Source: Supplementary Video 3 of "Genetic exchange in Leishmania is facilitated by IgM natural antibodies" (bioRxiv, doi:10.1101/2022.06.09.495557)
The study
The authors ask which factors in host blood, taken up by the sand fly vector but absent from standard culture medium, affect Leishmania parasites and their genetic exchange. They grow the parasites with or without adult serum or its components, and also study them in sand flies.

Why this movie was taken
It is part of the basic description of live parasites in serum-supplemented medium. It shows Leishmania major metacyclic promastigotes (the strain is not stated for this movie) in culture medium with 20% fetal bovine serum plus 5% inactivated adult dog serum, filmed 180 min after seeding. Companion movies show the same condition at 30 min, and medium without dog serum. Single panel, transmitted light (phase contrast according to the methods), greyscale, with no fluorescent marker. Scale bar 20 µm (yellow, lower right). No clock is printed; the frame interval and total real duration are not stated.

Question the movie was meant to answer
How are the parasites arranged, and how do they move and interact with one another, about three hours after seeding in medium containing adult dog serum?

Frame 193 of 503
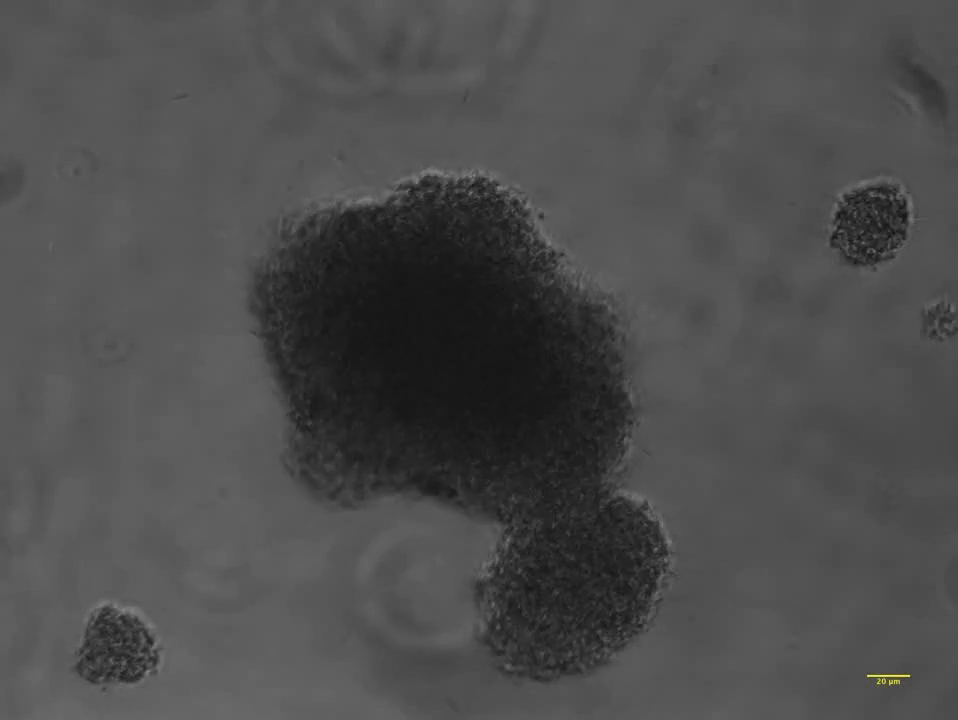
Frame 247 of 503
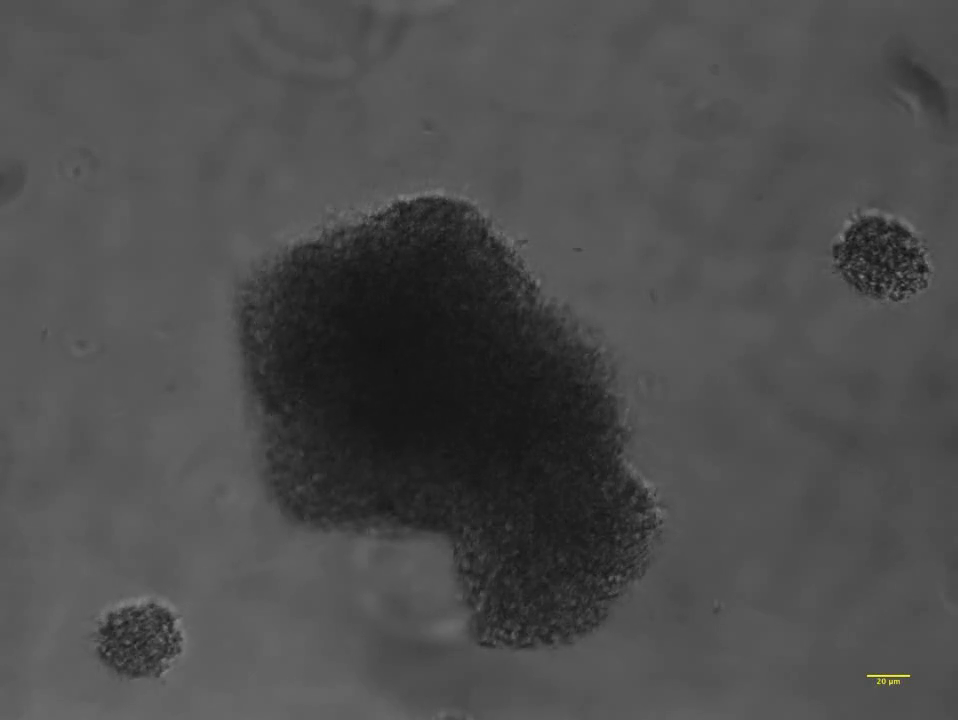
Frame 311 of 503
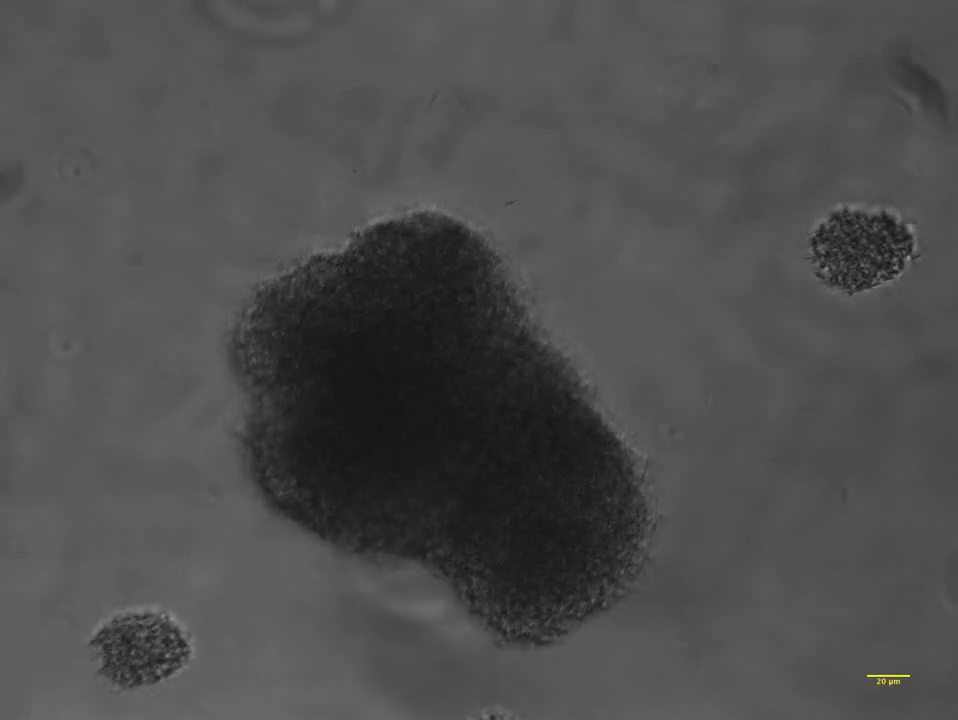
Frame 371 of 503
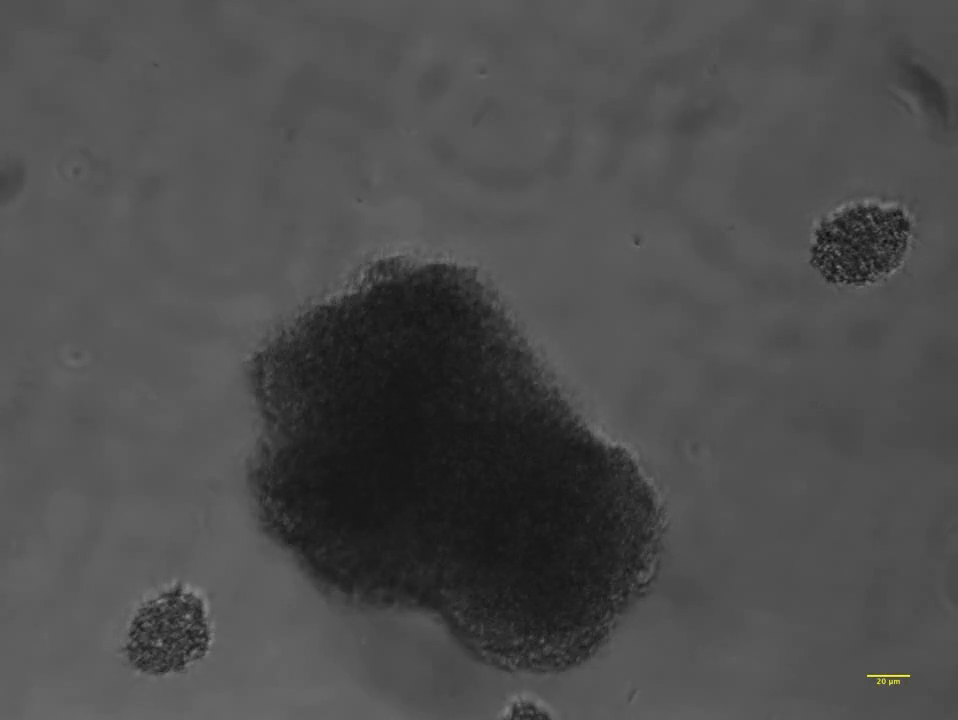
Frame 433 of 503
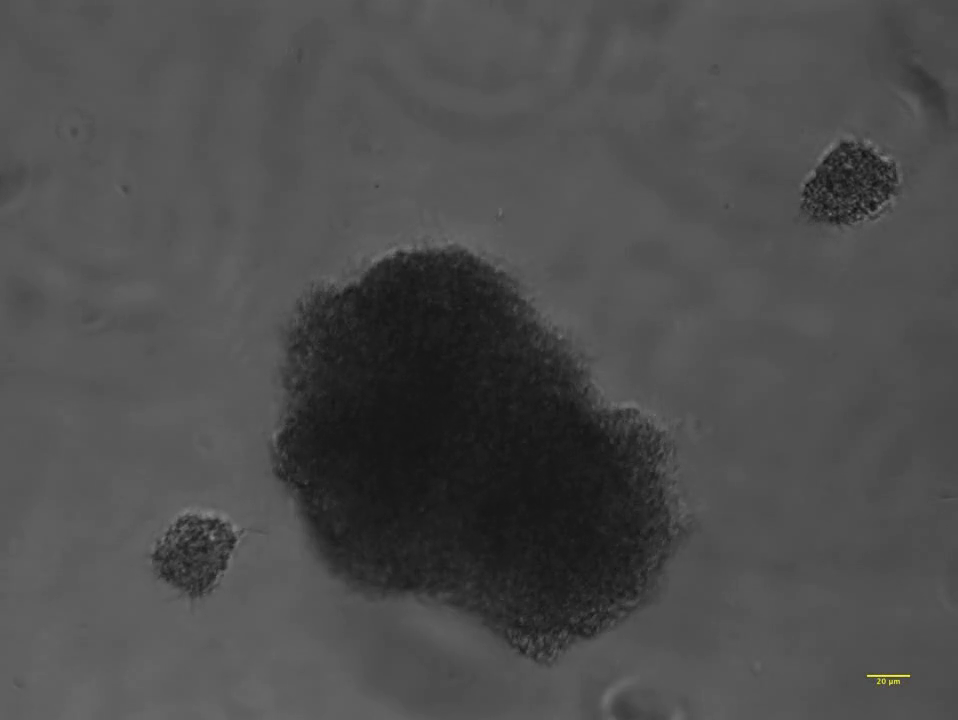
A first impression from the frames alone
Clumps seem to snap together over the last 10-20 µm after hovering nearby. Frames: the second-largest clump slides beside the largest with a nearly constant gap. It had been sinking out of the field, then reverses and joins within a few frames. The lower-left clump barely moves between 474 and 488, then shifts roughly 25 µm and overlaps the rim by 503 while the mass stays almost still. The cluster from below also goes from separate to joined between 373 and 388. Slow wandering followed by sudden closure is not what simple chance collision predicts. Inference: protruding flagella or free cells could bridge the gap and reel clumps together, invisible secreted filamentous gel could tether them, or flagellar currents could pull them in at short range. Sampling is sparse and only three events are seen, so chance remains possible.

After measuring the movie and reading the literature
Parasite clumps sometimes lunge together before touching
In two of the five mergers whose gap was measured, a swarming clump of Leishmania parasites waited 10-20 micrometres from a larger one and then closed the gap unusually fast; thin strands crossing a gap were seen in a different merger that was not unusually fast, so the cause is untested.

What cannot be settled comes first. These files hold no tracer beads or labelled flagella, so the cause of the closing motion is untested, and the one merger with visible strands was no faster than its own earlier approach.

Leishmania promastigotes in dog serum gather into living, wriggling clumps that wander and merge. The first reader thought that clumps hover and then snap shut. I measured the edge gap frame by frame. Two of four mergers in this movie do it, or two of five with one measured in Video 1.

The second-largest clump kept about 18 µm from the largest for nearly thirty frames, closed from 18.3 to 4.1 µm in six frames and was joined in the next. The lower-left clump waited at about 10 µm for fifteen frames, then closed from 9.5 to 1.9 µm in two. Each exceeded its own earlier motion while bystanders hardly moved. Because every merger must end with an inward step, I compared them with simulated wandering that also ends in contact: so large a final drop was never reached for the first and was rare for the second. The second is weaker: its step was 6.2 µm against a maximum of 5.0 µm for another clump, and over fifteen frames its approach was ordinary. Both closures hold at three segmentation settings.

The cluster from below joined within about ten frames, but its earlier position was mostly outside the field. A fourth merger, which the reader missed, was steady and slowed towards contact.

Video 3 resolves no link when closure begins. In Video 1, at higher magnification, two bristly clumps linger about 11 µm apart with projections pointing into the gap; thin strands span it at frames 741-743 and the bodies are pressed together by 749-755. Bridging is therefore seen in one merger, and pulling is inferred. My reading, slightly under even odds, is that sticky projecting parasites catch the neighbour in the two fast events. Chance swimming bursts are the main rival. Medium without dog serum has no clumps, so that control cannot test the approach.

The authors report that clumps fuse for up to a day and that parasites stay mobile, and their Fig. 2d shows strands across a cleft. In what I read they do not describe how clumps approach. Searches found antibody agglutination but no swimming clumps capturing one another. The decisive test is high-speed imaging of the gap with beads and labelled flagella, with and without IgM added to ready-made clumps.

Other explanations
1. Ordinary self-propelled bursts that happen to end in contact (about 33%). For: clumps move all the time; only 2 of 5 measured mergers are fast; C2 was already drifting sideways before 160; LL's 6.2 µm step is only modestly above the upper-right clump's maximum of 5.0 µm. Against: first-passage bootstrap. That null draws mostly on distant pairs and overlapping windows, so its fractions are descriptive.
2. Short-range flagellar currents (about 14%). For: closure begins with no visible contact; event 1 is mutual. Against: gap stable for 15-29 frames at the same distance. No tracers, so untested.
3. Invisible gel or IgM strands (about 5%). Nothing visible for it; IgM staining in the paper is inside fixed clumps. Untested.
4. Passing current, stage motion, frame loss or segmentation (about 3%). Bystanders hardly move, frame differences normal, three thresholds agree. Movement in depth cannot be seen.

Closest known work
Nearest opened: the source preprint 10.1101/2022.06.09.495557 (passages). Same clumps, same merging; left as new is only the approach: waiting then fast closure in 2 of 5 measured mergers, and strands across the gap in one. PMC9144296 (opened, searched for IgM, clump, aggregat: no match): review of Leishmania hybridization. Abstract openings only: PMC7124922 and PMC6367635 (antibody agglutination of fixed promastigotes; cells dead, no motion described); PMC2813273 (trypanosome communities migrating on agarose; on a surface, no antibody); PMC6322860 (choanoflagellate mutants aggregating into clumps; no clump-to-clump capture in the opening). Seven searches found no measured approach between swimming parasite clumps. The journal version of the source was not found and not read.

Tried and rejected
Frame loss or splice at the mergers. Common drift (bystanders). Threshold dependence. First null held a false -23.9 µm jump when the small clump entered the mass's mask; steps over 5.5 µm removed and test rerun with first-passage conditioning. Automatic gap for event 3 failed near the frame edge, so frames were read by eye. Extra speed tested in Video 1 and not found. A general rule that all mergers snap was rejected (event 4). Other Video 1 mergers (about frames 1-13 and 811-825) were viewed but not measured.

